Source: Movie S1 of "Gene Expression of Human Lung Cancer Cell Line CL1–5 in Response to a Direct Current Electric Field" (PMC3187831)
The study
The authors culture CL1-5 cells, a highly invasive human lung adenocarcinoma line, in microfluidic chips that apply a uniform direct current electric field, and use microarrays to compare gene expression in cells with and without the field. The microarray work is done in serum-free medium.

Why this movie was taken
It is a supporting observation of cells in serum-containing medium (DMEM with 10% fetal bovine serum, the same as the culture medium), where growth factors and other serum proteins are present. The cells are in the small electric-field chip (EFC) and receive 200 mV/mm for 4 hours. The view is a single panel of unlabelled cells in transmitted light on an inverted microscope; no fluorescent marker is mentioned. A minus sign on the left and a plus sign on the right are overlaid, presumably marking the cathode and anode sides. No clock or scale bar is visible in the frames shown; the frame interval is not given, and it is not stated that the movie spans exactly the 4 hours.

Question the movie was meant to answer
How, if at all, do CL1-5 cells behave in a direct current electric field when serum is present?

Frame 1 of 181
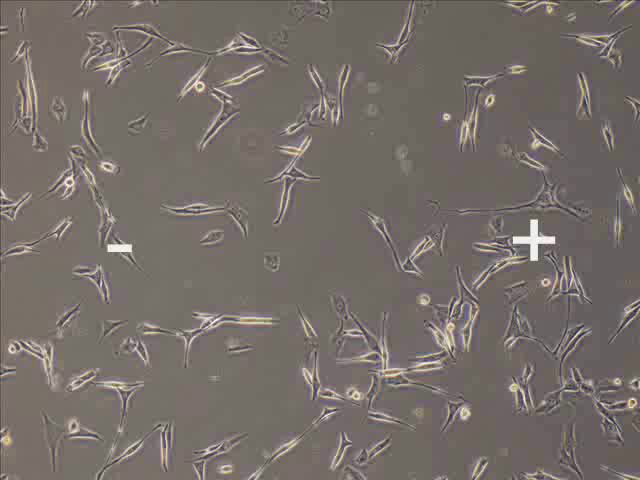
CL1-5 cells are invasive lung adenocarcinoma cells that crawl singly. Actin polymerisation pushes out a leading lamella, integrin adhesions grip the substrate, and myosin contraction pulls up the rear. Without an external cue, the direction of each cell is set by its own shifting polarity, by its neighbours and by whatever soluble factors reach it. A direct current field adds a common axis. At 200 mV/mm, a cell 50 µm long has about 10 mV between its ends, which in other cells is thought to redistribute charged membrane proteins or bias channels and receptors, and so tilt PI3K and Rho-family signalling toward one side. EGFR is an unlikely sensor here: in CL1-5 cells it gathers on the cathodal side, and an EGFR-blocking antibody leaves anodal migration intact (PMC3739739). Earlier work found anodal migration in serum-free medium; here the test is whether it survives in serum, whose growth factors could strengthen or mask the cue.

The population is now sparse and well spread, so most cells have free substrate to crawl on. Many are mesenchymal-looking spindles or tripolar cells with long processes, some touching in short chains. Their long axes point in many directions, with no obvious common alignment to the minus–plus axis. A few round, phase-bright cells are probably dividing or poorly attached. One frame cannot show migration.

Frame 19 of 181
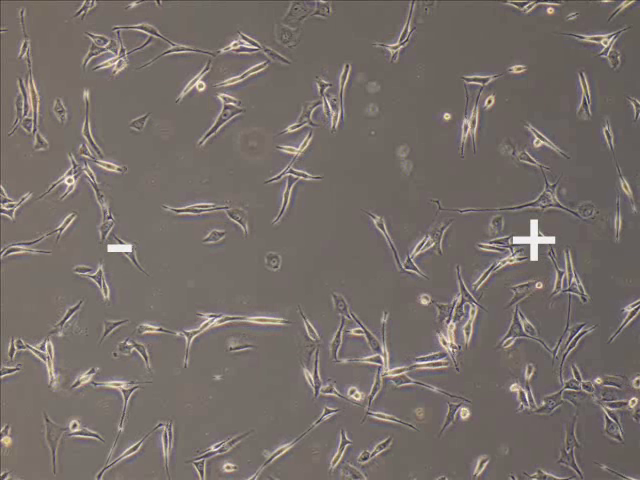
The CL1-5 cells are remodelling their protrusions and contacts more than they are travelling; most bodies remain near their starting places a tenth of the way through the movie. Several spindles push ends toward the anode side, including the long chain below centre, presumably by actin-driven extension on new adhesions. Among the cells or small groups that shift clearly, about eight move anodeward and two cathodeward, while fixed bright beads stay put, so drift is not the reason. Yet one cell in the upper left chain lengthens its process the other way, and so few movers make a directional bias only a possibility.

Individual cells follow their own programmes. A compact, bright cell above the minus sign re-spreads into a spindle, while another near upper centre pulls in an upper process, probably by myosin contraction. The large tripolar cell above the plus sign rests the tip of its short anode-side arm against a flat, rounded neighbour with its own visible nucleus; compression hides this cell in the opening pictures, so its appearance is not a lamella spreading from the arm. The tripolar cell's long opposite process persists, so its rear has not released.

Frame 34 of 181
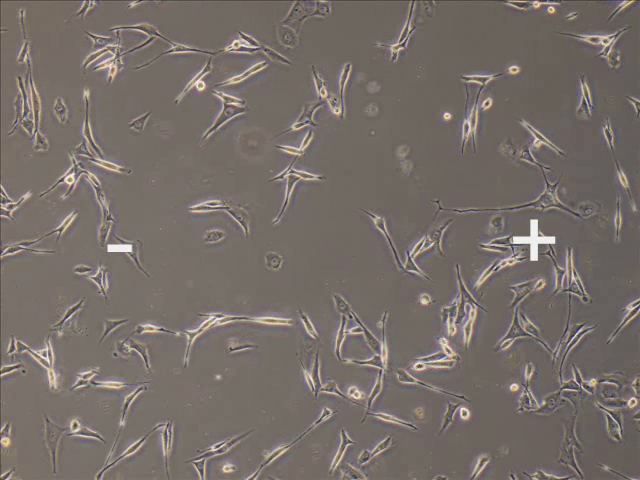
Some CL1-5 cells now let go of old attachments, while most bodies stay near where they were. Below centre, at the junction where several spindles met, the cathode-facing ends of two cells came free together early in the interval and shortened toward the anode, one leaving a rounded, bright tip. Probably myosin-generated tension broke a weak adhesion or cell-cell contact and the ends recoiled. The whole event falls between two successive pictures, probably about 5 minutes apart if the movie spans the 4 hours, so its speed cannot separate elastic recoil from active contraction. Later, the link between these cells and the cluster above them thinned and opened.

Between the minus sign and centre, the elongated pair withdrew its cathode-facing tail, mostly late in the interval, which fits rear release. These losses favour the anode side, but recoil follows wherever the remaining anchors lie, and across the field the cells that shift clearly are nearly balanced between the two poles, so they are weak evidence for field guidance.

Elsewhere, a small spindle near the top, toward the anode side, rounded up, and the cell near upper centre re-extended an upper process, so its earlier retraction was reversible. The large tripolar cell still holds its long rear process.

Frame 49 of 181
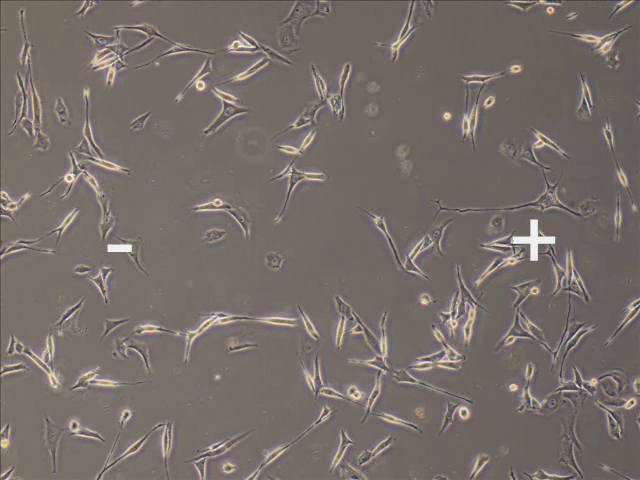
The CL1-5 cells continue to cycle through extension, adhesion and release, and their displacements lean slightly toward the anode. The long chain below centre extends its anode-side tip further, and the spindle above the large tripolar cell shifts that way as its rear end shortens. Attached debris and the large tripolar cell's long rear process stay put, so drift of the view does not explain these movements.

The exceptions matter. Near the bottom, on the cathode side, a long spindle abruptly withdraws its upper, anode-side end about midway through the interval, leaving a rounded bright tip. This is probably myosin-driven recoil after adhesion failure, and it runs against the anodal trend. In the cluster below centre, a link between two cells opens late and both freed ends pull back. Beside that cluster, a compact bright cell re-spreads into a spindle, its new end pointing up and somewhat cathodeward.

Protrusion and release therefore still occur in several directions. Any field bias is weak so far, and with no field-free control, serum-driven motility could explain much of this.

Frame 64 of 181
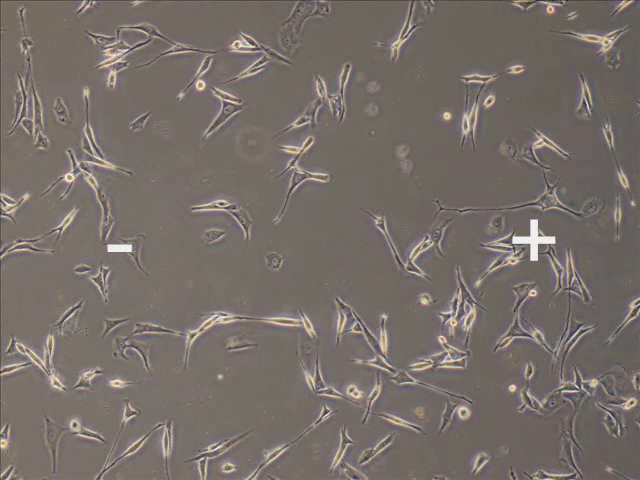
The CL1-5 cells are still exchanging adhesions rather than travelling as a population, and some ends that recoiled earlier are now spreading again. The spindle near the bottom on the cathode side fans out a new tip from its withdrawn upper end, so that loss of grip did not abolish protrusion there. The small cell near the top, toward the anode, replaces its rounded end with a pointed extension facing the anode.

The releases seen here more often free the cathode-facing end. In the cluster below the plus sign, one spindle retracts its lower end early, leaving a thin strand, probably a retraction fibre; another abruptly withdraws its upper, cathode-facing end late, leaving a bright tip. On the cathode side, a touching pair separates past mid-interval as its anode-side cell lets go with its cathode-facing end and draws in toward the anode, while keeping a thin anode-facing process. That is what rear release during anodal movement would look like, though tension on a weak contact would do the same.

The long chain below centre again advances anodeward, just enough to meet the neighbouring spindle, and contact may now limit it. Anodal bias remains small in each cell.

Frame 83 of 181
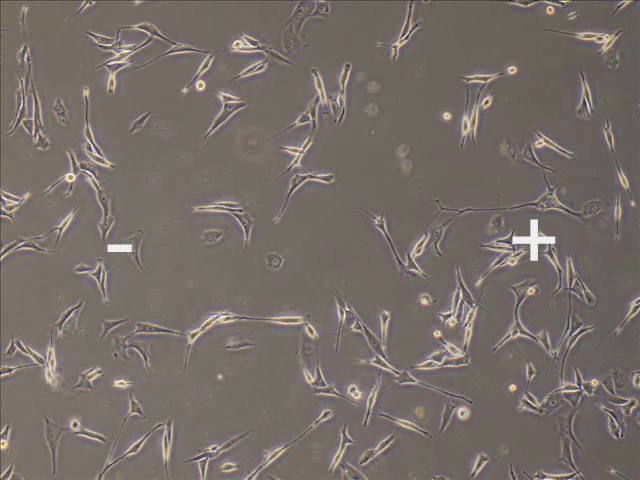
CL1-5 cells are still making and breaking contacts, and one meeting now seems to change a cell's shape. Just after the long chain below centre reaches it, the neighbouring spindle withdraws its upper end and becomes a compact, bright body, while the chain gains only a little more ground toward the anode. This fits contact inhibition of locomotion, in which Rho-driven contraction collapses the touched protrusion, but a chance loss of adhesion would look similar.

In the cluster below the plus sign, a spindle body refills the thin strand that joined the upper and lower cells, probably by re-extending along adhesions left behind.

The field's direction begins to show in the population: about thirteen cells or small groups shift clearly toward the anode and only three toward the cathode. The steps are small, and single cells still disagree. In the upper left, one spindle shortens its cathode-facing end, while another above the minus sign withdraws its anode-facing tail. The spindle near the top on the anode side lengthens cathodeward. The small cell beside the anode-side top group loses its anode-facing extension and rounds up again, so that earlier anodal protrusion did not persist.

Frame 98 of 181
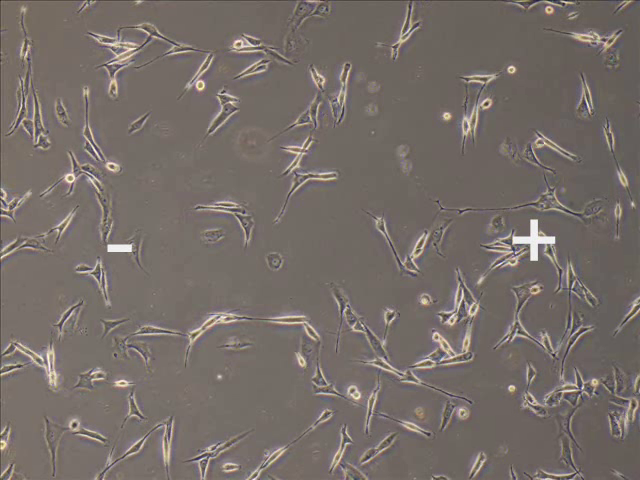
CL1-5 cells are still cycling between collapse and re-spreading, and the cell that shortened on meeting the long chain below centre now stretches back into a short spindle. It extends at both ends: the lower end points down and toward the anode, while the upper end stays against the chain tip, which hardly advances. Its collapse was therefore brief, and it did not move off from the contact as full contact inhibition would predict.

Just below, a spindle lets go of its lower neighbour around mid-interval and contracts to a bright, compact body, probably under myosin tension. In the adjacent cluster, another cell fans out its upper end toward both sides.

Releases remain mixed in direction. A spindle in the upper left, on the cathode side, rounds up its anode-facing end, the cell near upper centre narrows its anode-side arm, and a cell near the bottom shortens its long lower tail. The large tripolar cell still keeps its rear process. Even so, about eight cells or small groups shift clearly toward the anode against two toward the cathode, so a small shared bias continues beneath these reversals, although most cells hardly travel.

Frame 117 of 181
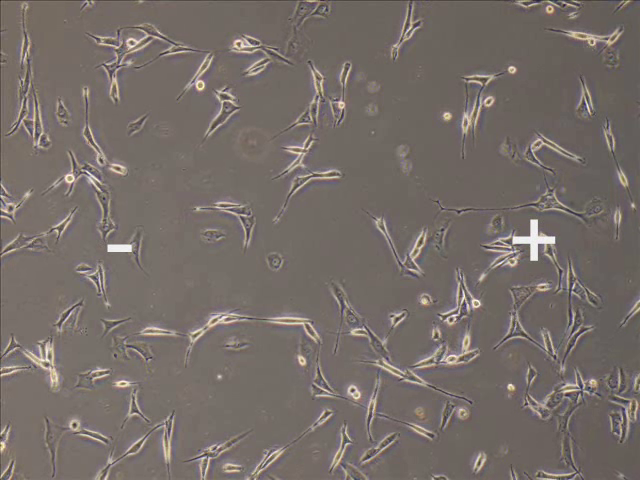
CL1-5 cells in the cluster below the plus sign are losing spread area by contraction rather than moving off together. The spindle on its anode side draws into a small, bright sphere early in the interval. Around mid-interval an elongated bright body lower in the cluster abruptly gives way to a round body resting on the spindle below and a small, separate cell above. The body that had refilled the strand shortens again, so that bridge was temporary. Myosin tension acting on weakened adhesions could explain these collapses. Mitotic rounding is possible for the spheres, but no division is visible.

Protrusion continues elsewhere. On the anode side of this cluster, a broad cell spreads its lamella while its bright partner elongates anodeward, and the small cell below centre widens an anode-facing arm. Its neighbour, however, sends a thin process cathodeward. Near upper centre a spindle collapses around a bright bead, and a rounded body forms around mid-interval in the upper left chain. The long chain gains slight anodal ground. About eleven cells or small groups shift clearly anodeward against four cathodeward, so the anodal bias persists, but as small individual shifts rather than collective travel.

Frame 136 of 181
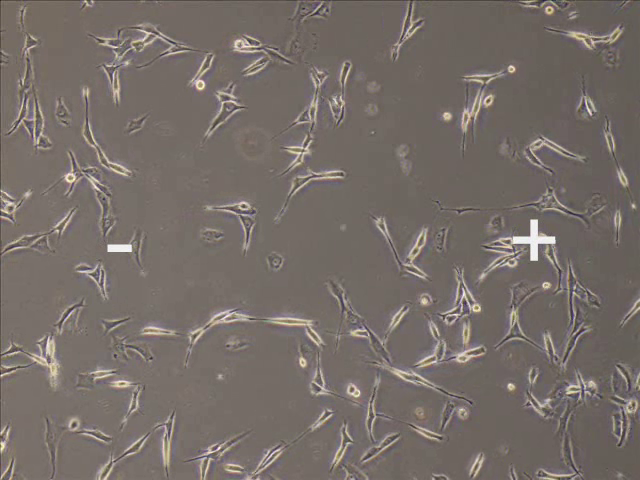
CL1-5 cells are now recovering as well as collapsing, so much of the recent rounding was reversible. In the cluster below the plus sign, the small cell left by the abrupt rearrangement stretches upward into a spindle, and the round body on the spindle beneath it flattens. The small cell below centre turns its broad arm into a slender spindle pointing up and anodeward, and a rounded cell above the minus sign re-extends toward the anode. Such re-spreading argues against mitosis in these cells and fits a cycle of myosin contraction followed by renewed actin protrusion and adhesion.

Some cells still collapse: the bright partner that had elongated anodeward abruptly rounds into a small sphere before mid-interval, and its broad neighbour's lamella narrows.

Cathode-facing tails shorten in the pair between the minus sign and centre and in a spindle near the upper left chain, consistent with weak anodal bias. The large tripolar cell keeps its rear process, and most cells remain near their starting places.

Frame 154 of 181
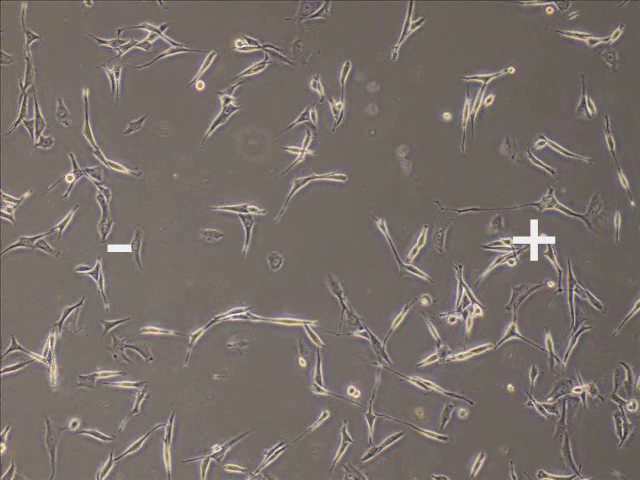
CL1-5 cells continue to alternate between collapse and re-spreading, while several make small gains toward the anode. In the cluster below the plus sign, the small bright sphere flattens early into an angular cell, further evidence that its rounding was not mitosis. The spindle at the bottom of this cluster lengthens anodeward until its tip nearly meets the neighbouring tripolar cell.

Beside it, the bright body joining that tripolar cell to the broad cell above shrinks abruptly past mid-interval to a small bead, then flattens; sudden loss of adhesion under myosin tension is likely. Near upper centre, a stretched link between two cells opens early and both ends draw in, again like recoil.

Anode-facing tips also advance on a spindle above the minus sign, in the pair between that sign and centre, and on a spindle above the large tripolar cell. These gains fit weak anodal bias, but most bodies barely move, and the large tripolar cell still holds its rear process.

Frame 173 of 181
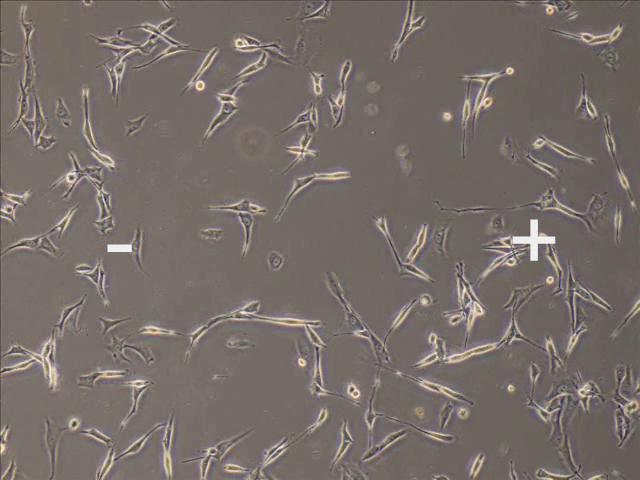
CL1-5 cells are still advancing some ends while losing grip at others, and the releases oppose each other in direction. In the upper left, the lower cell of the long bent spindle abruptly withdraws its anode-facing tip late in the interval, leaving a short, bright end. In the cluster below the plus sign, a small spindle loses its upper, cathode-facing end past mid-interval and contracts into a bright bead. Each happens between two successive pictures, so its true speed is not resolved; myosin-driven shortening after adhesion failure is likely, and it probably follows local anchorage more than the field.

Beside that bead, the neighbouring spindle keeps lengthening anodeward and now meets the tripolar cell, with no collapse yet, so contact does not always trigger retraction. The long chain and a spindle below the plus sign also gain slightly toward the anode, but the spindle above the lone bright bead in the upper left lengthens cathodeward. The large tripolar cell still holds its rear process. About eleven cells or small groups shift clearly toward the anode against four toward the cathode, so the anodal bias lasts to near the end of the movie. Random motility stimulated by serum would not favour one pole, but without a field-free control the field is not proved to be the cause.

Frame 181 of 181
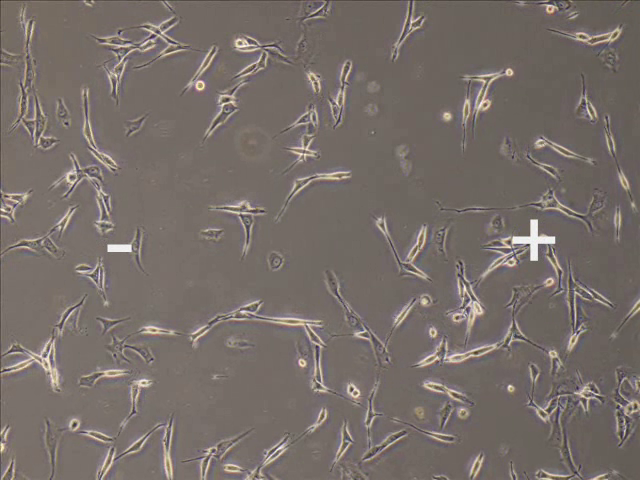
CL1-5 cells are still losing weakly held ends as the movie closes. Below centre, the spindle on the anode side of the chain loses the thin, cathode-facing strand that linked it to neighbouring cells. The strand breaks first, then the remaining tail draws in and leaves a bright, compact body, as expected if myosin tension outlasts adhesion. Nearby, a rounded bright body detaches from a small cell, and the spindle touching the tripolar cell's anode-side arm withdraws its upper end and rounds it.

The cathode-side release fits anodal bias, but local anchorage explains it equally well. The large tripolar cell never released its rear process, and most bodies end near where they began. Over the whole movie, however, about twenty-one cells or small groups have moved clearly toward the anode and only four toward the cathode, while fixed bright beads have stayed put; the fastest, in the pair between the minus sign and centre, has travelled more than half its own length. In serum, these cells therefore show an anodal bias, expressed cell by cell rather than as collective movement. A field-free control would be needed to assign it to the field.

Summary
CL1-5 cells crawl by extending actin-driven protrusions, gripping the substrate and contracting to release the rear; a field could tilt this cycle toward one pole. In the first frame, sparse spindle-shaped and tripolar cells point in many directions. By frames 19–49, some tips advance toward the anode and some tails shorten, but other cells retract or extend the opposite way. Around frames 64–98, contacts form and break, and a cell touched by the long chain below centre collapses, then re-spreads while still in contact. In frames 98–154, several cells round up and many later flatten, so much of this rounding was reversible. Through frame 181, anode-facing tips keep advancing while weakly held ends still detach. Most bodies end near where they began, but those that moved went mainly toward the anode. The large tripolar cell never releases its long process. No clock is given; the movie holds about 49 distinct pictures, so they are probably 5 minutes apart if it spans the 4 hours.

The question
Yes, with limits. In serum, CL1-5 cells remain adherent and motile under the field, and those that move are biased toward the anode. Of 75 tracked cells or small groups, about 21 moved clearly anodeward, four cathodeward, and the rest stayed near their start, while fixed bright beads stayed put. Anodal movers outnumbered cathodal ones in every interval, narrowly in frames 19–34 and mostly by two to one or more elsewhere, so the bias is persistent rather than one event. The long chain's tip, the pair near the minus sign, the branched cell at upper centre, the spindle above the tripolar cell and one near the bottom all gain anodeward; the upper cell at the anode-side edge extends cathodeward. This agrees with other work in 10% serum at a stronger field, 300 mV/mm, where CL1-5 cells migrated anodally as consistently as in serum-free medium, moved at random without a field, and were faster with it (about 14 against 8.5 µm/h; PMC3739739). In this movie alone, without a field-free control and a serum-free comparison, neither the field's contribution nor serum's can be isolated.

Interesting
First, the anodal bias appears without the cells turning to a common axis: their long axes stay spread over many directions from start to finish. Cells in electric fields may also reorient their long axis (PMC3739739), so steering and alignment may be separable here. Spindles lying along the field gain somewhat more ground on average than those across it, but the difference is not reliable. Confidence is moderate for the missing alignment and low for the rest; track orientation and displacement together, over longer times, with field reversal and no-field controls.

Second, the cell touched by the chain collapses soon after frame 64 but re-spreads by frame 98 with its upper end still against the chain, and a spindle meeting a tripolar cell by frame 173 does not collapse. Contact may trigger only a brief contraction, or none, depending on which cell surfaces meet. Confidence is low, from single encounters; score many collisions with and without Rho-kinase or cadherin inhibition.

Third, the large tripolar cell keeps its cathode-facing process throughout. Persistent adhesion or failed rear contraction could hold it while neighbours move. The persistence is clear, but its cause is a guess; image paxillin and myosin, then cut the process by laser to see whether the body advances.

